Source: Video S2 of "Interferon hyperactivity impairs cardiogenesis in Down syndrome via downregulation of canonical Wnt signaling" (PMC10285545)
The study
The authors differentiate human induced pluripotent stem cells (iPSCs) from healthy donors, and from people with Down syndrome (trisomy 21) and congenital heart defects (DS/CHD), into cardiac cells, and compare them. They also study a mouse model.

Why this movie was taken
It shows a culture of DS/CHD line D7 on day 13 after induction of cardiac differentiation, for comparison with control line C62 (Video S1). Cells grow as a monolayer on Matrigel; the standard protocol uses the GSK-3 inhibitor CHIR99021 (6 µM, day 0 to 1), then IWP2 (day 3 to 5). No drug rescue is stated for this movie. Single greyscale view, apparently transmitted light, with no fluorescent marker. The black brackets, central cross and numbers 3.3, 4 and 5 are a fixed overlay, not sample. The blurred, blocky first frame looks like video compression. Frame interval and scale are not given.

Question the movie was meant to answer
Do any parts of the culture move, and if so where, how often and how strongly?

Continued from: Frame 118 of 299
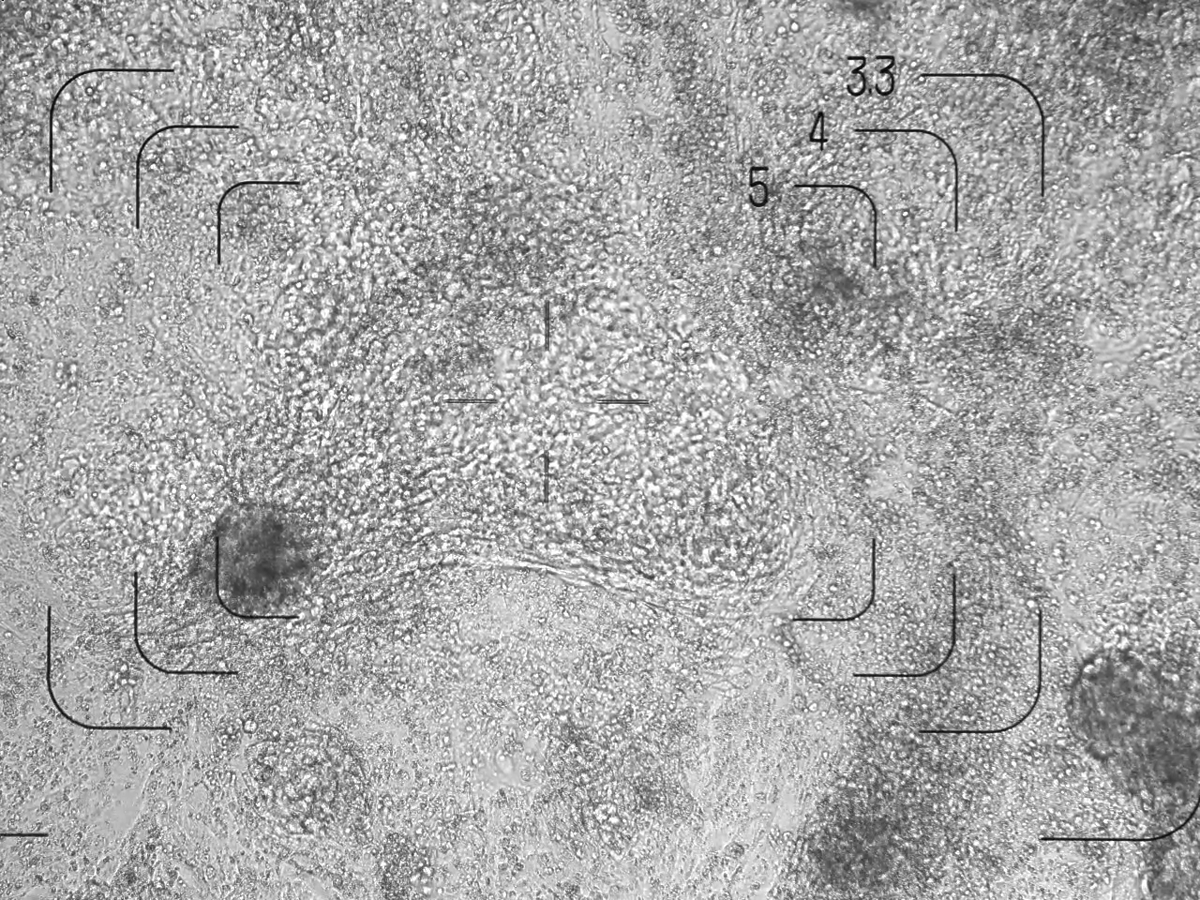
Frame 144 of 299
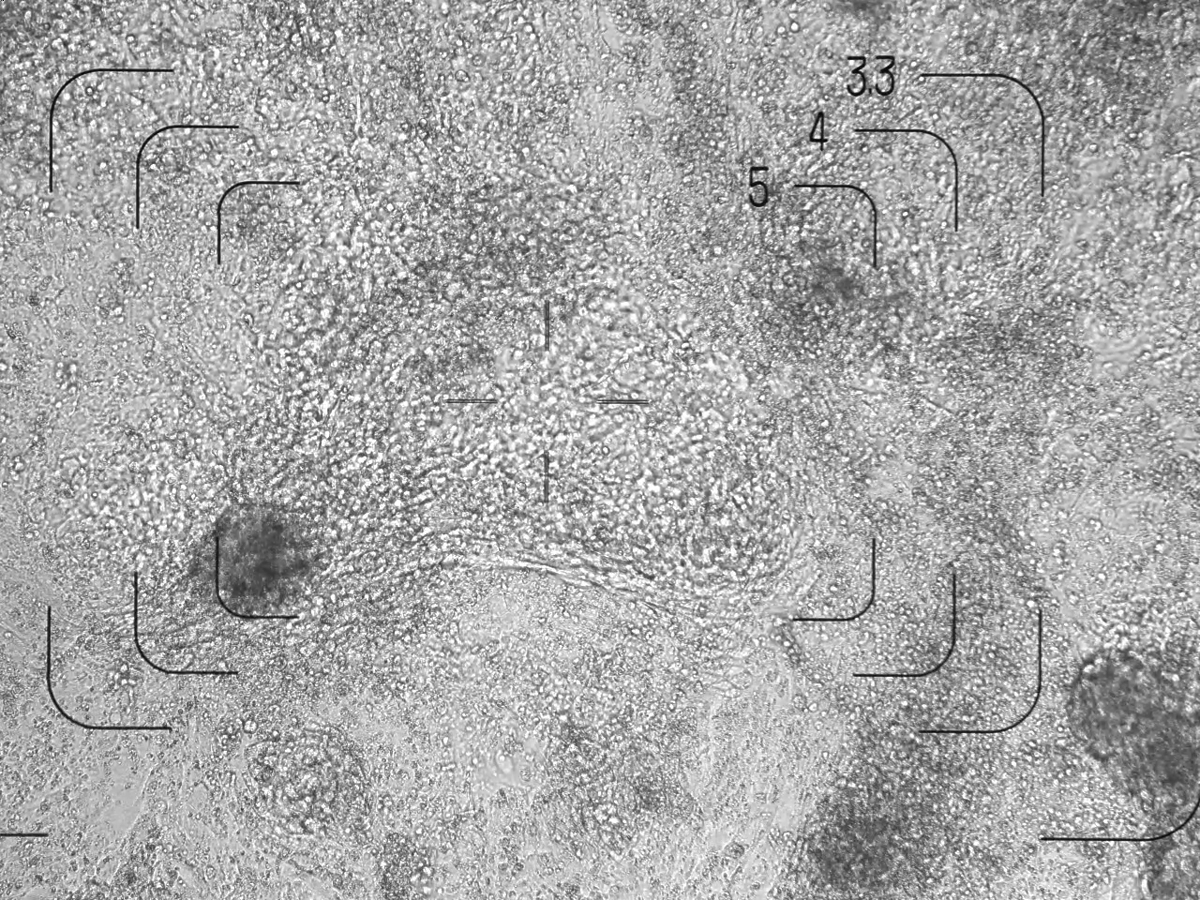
The main heart muscle is resting between beats. The dense region, the ridge and the dark row of cells below the dense region's lower right corner only creep back through the last part of relaxation, and by frame 144 they are at their resting places. That row is tugged slightly during beats, so its stillness here marks a pause and not an absence of muscle nearby.

The smaller patches keep their own time. The mottled clump below the ridge releases at about frame 129, after about 38 frames of contraction, while the whorl-like group below the lower left aggregate stays tight throughout. Such long contractions suggest that calcium stays high in those cells or is cleared slowly, which is a guess. Gap junctions normally force neighbouring cardiomyocytes to fire and recover together, so these differences fit islands of muscle separated by non-muscle cells that carry excitation poorly.

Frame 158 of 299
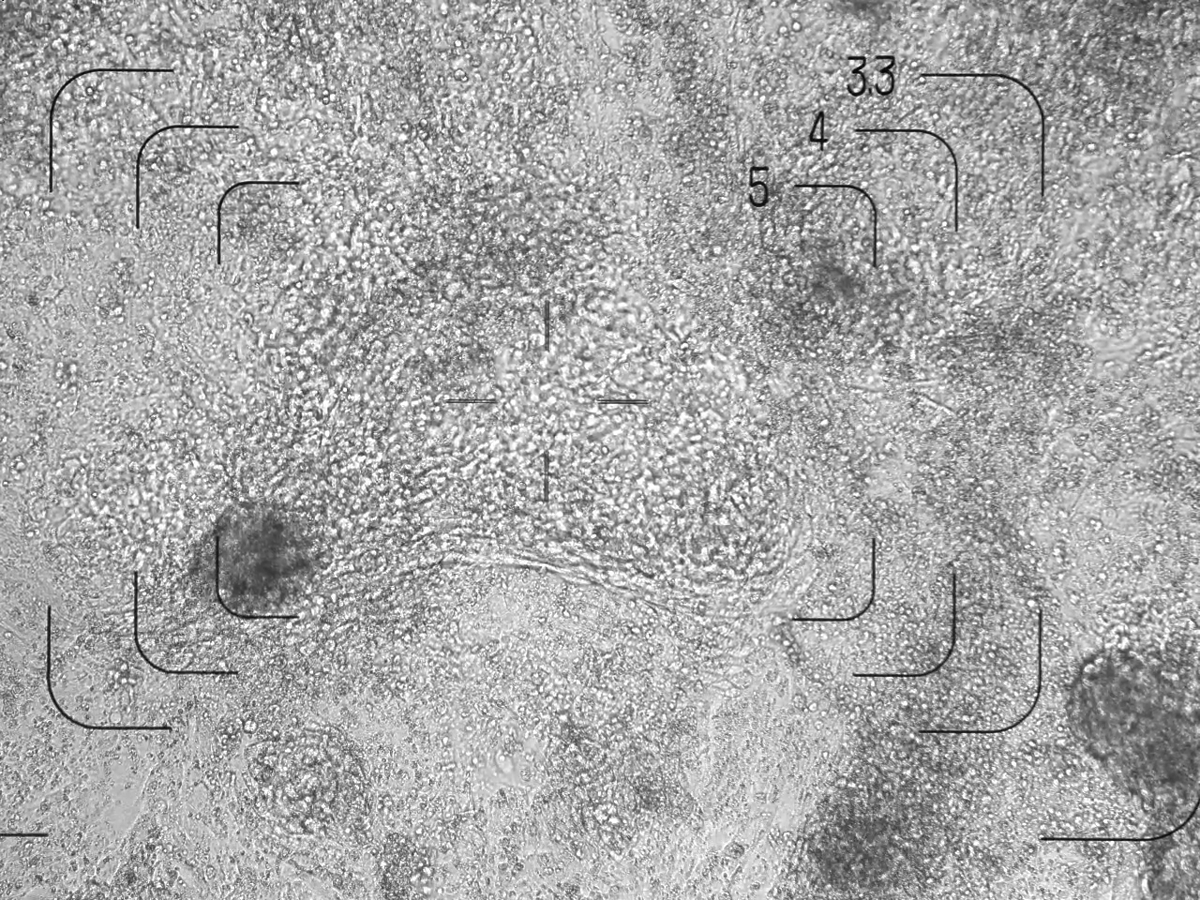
The culture beats a third time. The cells below the upper right dark patch start moving at about frame 147, the dense region and ridge follow within about a frame and the left side a little later, and the muscle is almost fully shortened by frame 153. About 67 frames separate this beat from the last, close to the earlier interval of 70, so the main muscle has a fairly regular pacemaker.

The order of movement, upper right first and left last, repeats that of the previous beat. Repetition favours a real route of excitation over flicker, since random noise would change the order. In other iPSC-derived sheets excitation crosses at about 0.2 m/s (PMC7511828), but with no scale or frame interval the speed here cannot be worked out. The mottled clump below the ridge, which tightened soon after the second beat, has not done so by frame 158, and the whorl-like group is still held from its earlier contraction.

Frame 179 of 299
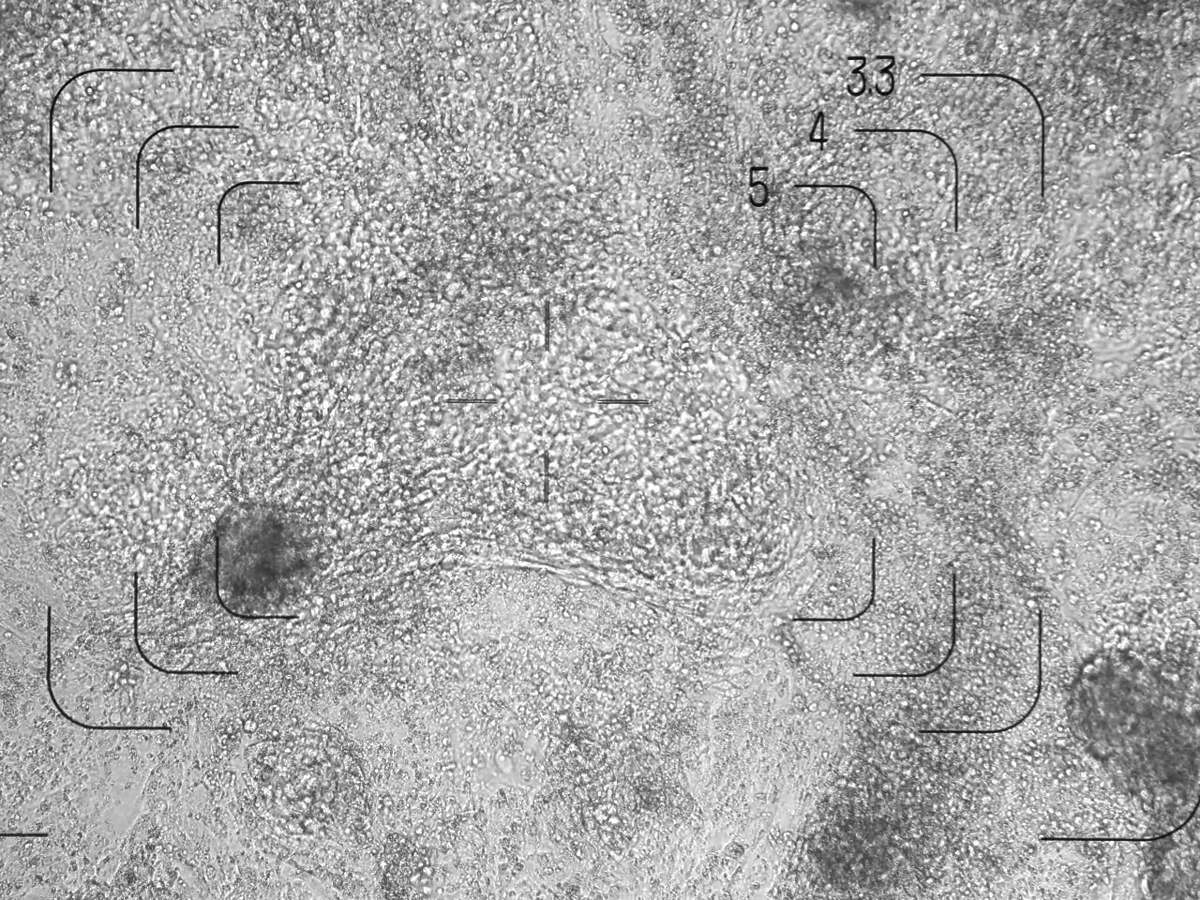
The main heart muscle holds its third contraction and then relaxes, passing halfway at about frame 177. In the left half of the dense region the crowded cells and the lower left aggregate are carried back down together, at the same time as the ridge. The aggregate keeps its shape while the tissue just below it is stretched during each pull, so it behaves as a passenger or a weak contributor and not as the main source of force.

The whorl-like group below the aggregate releases too, starting at about frame 164, after a contraction of about 66 frames. It lets go before the main muscle does, which is further evidence that it keeps separate time. At frame 179 the dense region has not quite returned, and its slow tail fits gradual calcium removal and elastic recoil. Cardiomyocytes have clearly formed in this field, so what remains open is how many there are and how well they are connected.

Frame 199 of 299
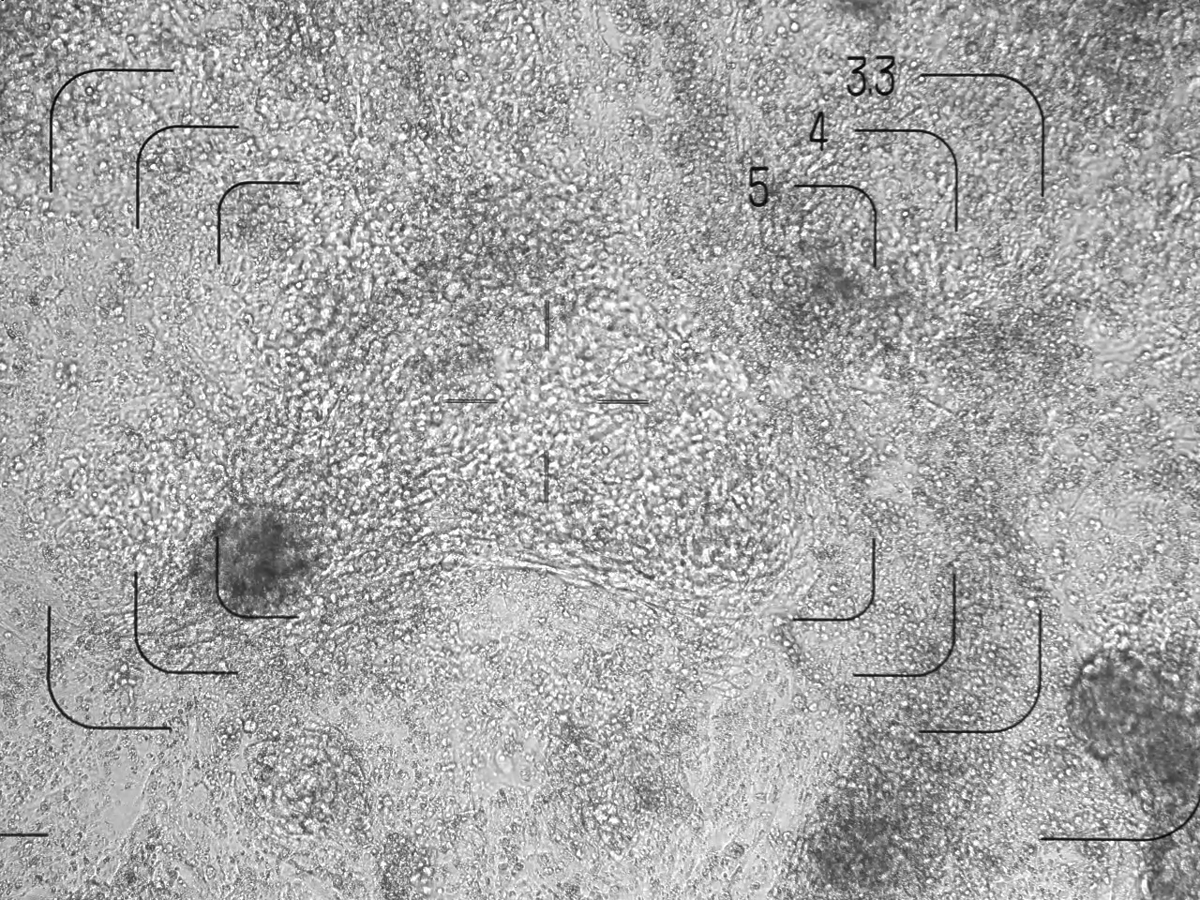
The heart muscle rests between its third and fourth beats. Crowded cells along the dense region's left border and those above the lower left aggregate creep back through the last of their relaxation and then stop, as does the whorl-like group below the aggregate. No new contraction starts, and the mottled clump below the ridge stays relaxed, having missed the third beat.

The pause belongs to the rhythm. With about 27 of every 70 frames spent contracted, most of each cycle is relaxation and rest, during which pacemaking cells drift slowly back toward threshold. The thinner layer on the left is moved only slightly even at full contraction, so it probably contains little working muscle, or muscle too weak to move it against the dish. At ordinary video rate, still a guess, the rhythm is about 26 beats a minute. Other young iPSC-derived cardiomyocytes range from about 9 calcium transients a minute at day 20 (PMC6831300) to about 45 beats a minute (PMC5016736), so the rate itself is not unusual.

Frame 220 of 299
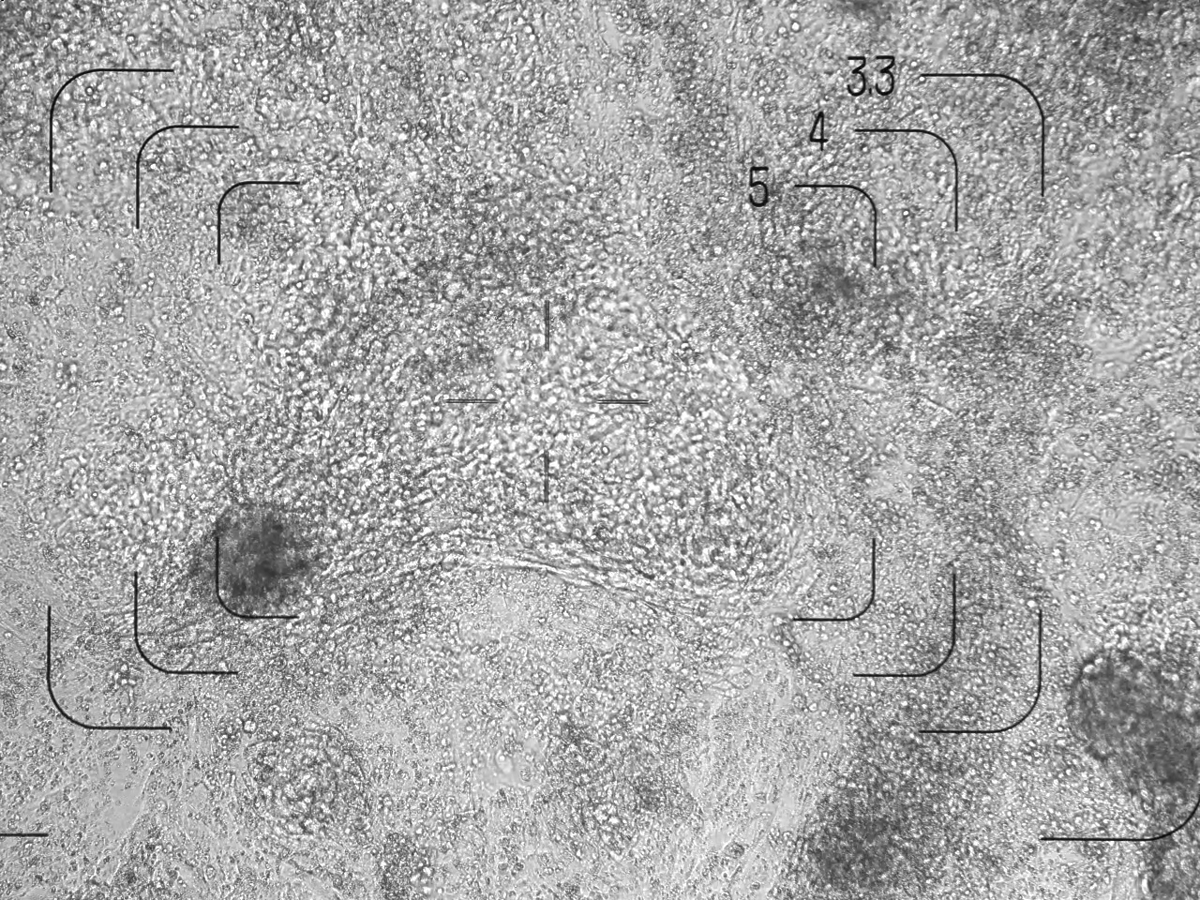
The heart muscle rests, then begins its fourth beat at about frame 219, close to 70 frames after the third. Frame 220 catches it just starting. Cells below the upper right dark patch have already covered about half of their pull, the ridge about a third, and the lower left aggregate has scarcely moved. This is the clearest single view of activation reaching the upper right before the left, in the same order as in the two beats before.

The interval is steady, so the pacemaker is regular over the beats seen. The rate and the long contraction could reflect immature cells, the trisomic line or filming conditions. In other iPSC-derived cardiomyocytes, cooling slows beating and stops it near 20 °C (PMC10098744), and the temperature here is not given. One line under one condition therefore cannot assign the slow cycle to chromosome 21.

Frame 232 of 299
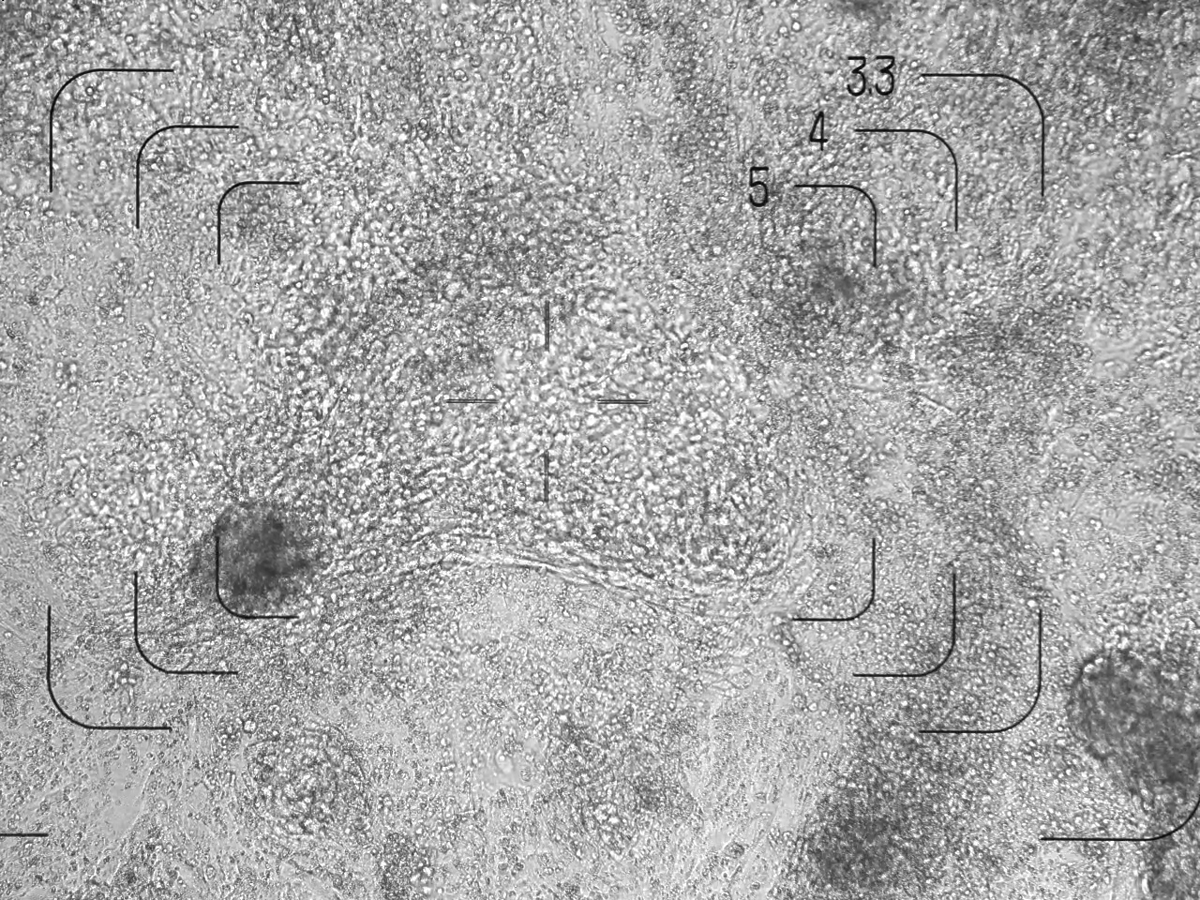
The heart muscle completes its fourth shortening and holds it. By about frame 224 the ridge strands are drawn into the dense region, the right half of the dense region has moved toward its middle, and the lower left aggregate and the crowded cells above it are carried upward as one. The size and pattern of the pull nearly match those of the second and third beats, so the same cells are probably doing the work each time.

The mottled clump in the thinner layer below the ridge starts its own contraction at about frame 229, ten frames after the main muscle. Its previous one also began about nine frames after a main beat, and it skipped the beat between. This could be a poorly coupled island that answers only every second excitation, because it needs longer to recover, or a separate slow pacemaker that happens to fall in step. Two events cannot tell these apart.

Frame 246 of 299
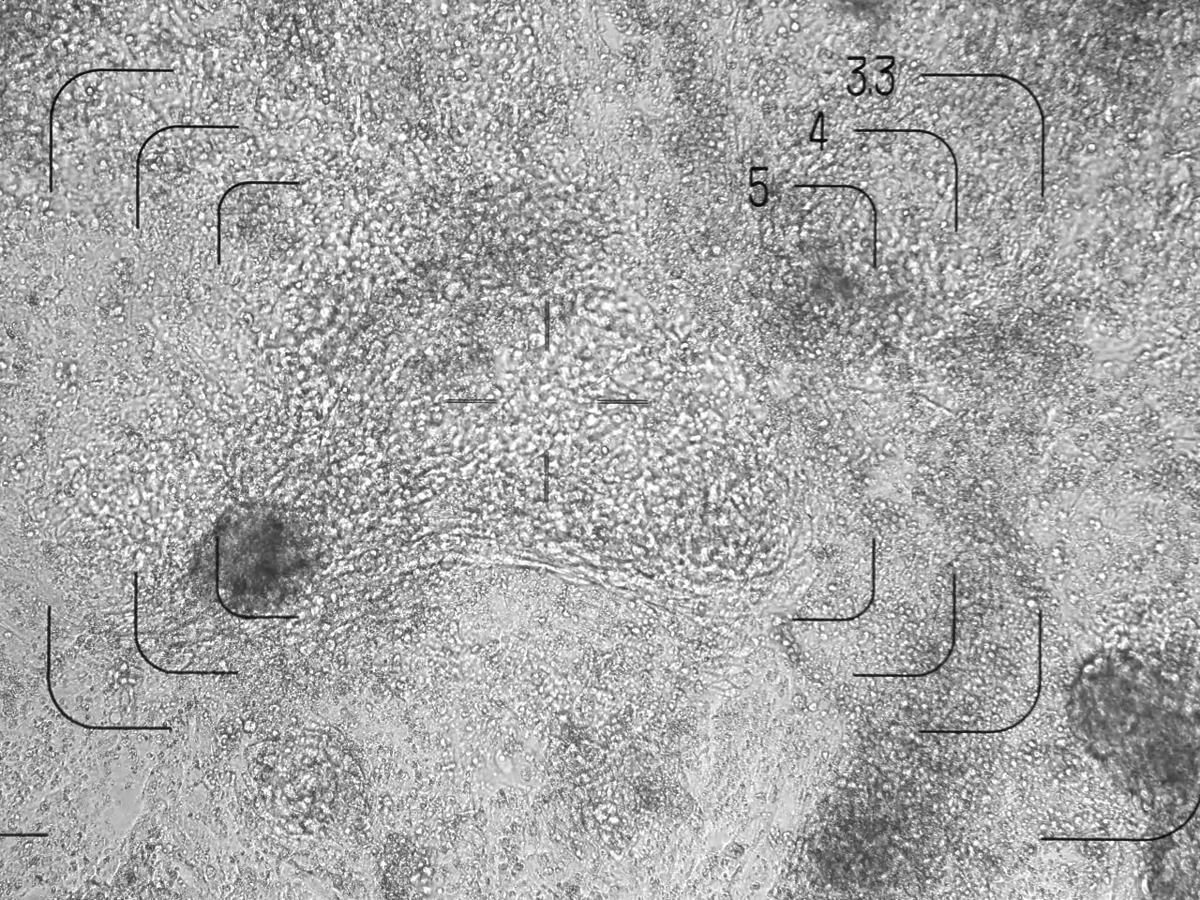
The heart muscle holds its fourth contraction for most of this interval and then begins to relax, unevenly. By frame 246 the cells below the upper right dark patch have given up more than half of their pull, while the crowded left border, the lower left aggregate and the dense region's right half are still almost fully drawn in. Relaxation therefore starts where contraction started, as it would if each region stays active for a similar time after its own excitation.

As the upper right side lets go, the cells there are pulled back past the still-contracted dense region, showing that the areas are mechanically linked as well as probably electrically linked. The mottled clump below the ridge stays tight. The whorl-like group and the dark mass at the bottom of the field do not move. Beating in D7 is therefore patchy: several areas shorten, while parts of the thick tissue do not. Staining for cardiac troponin T would show whether the still parts lack muscle.

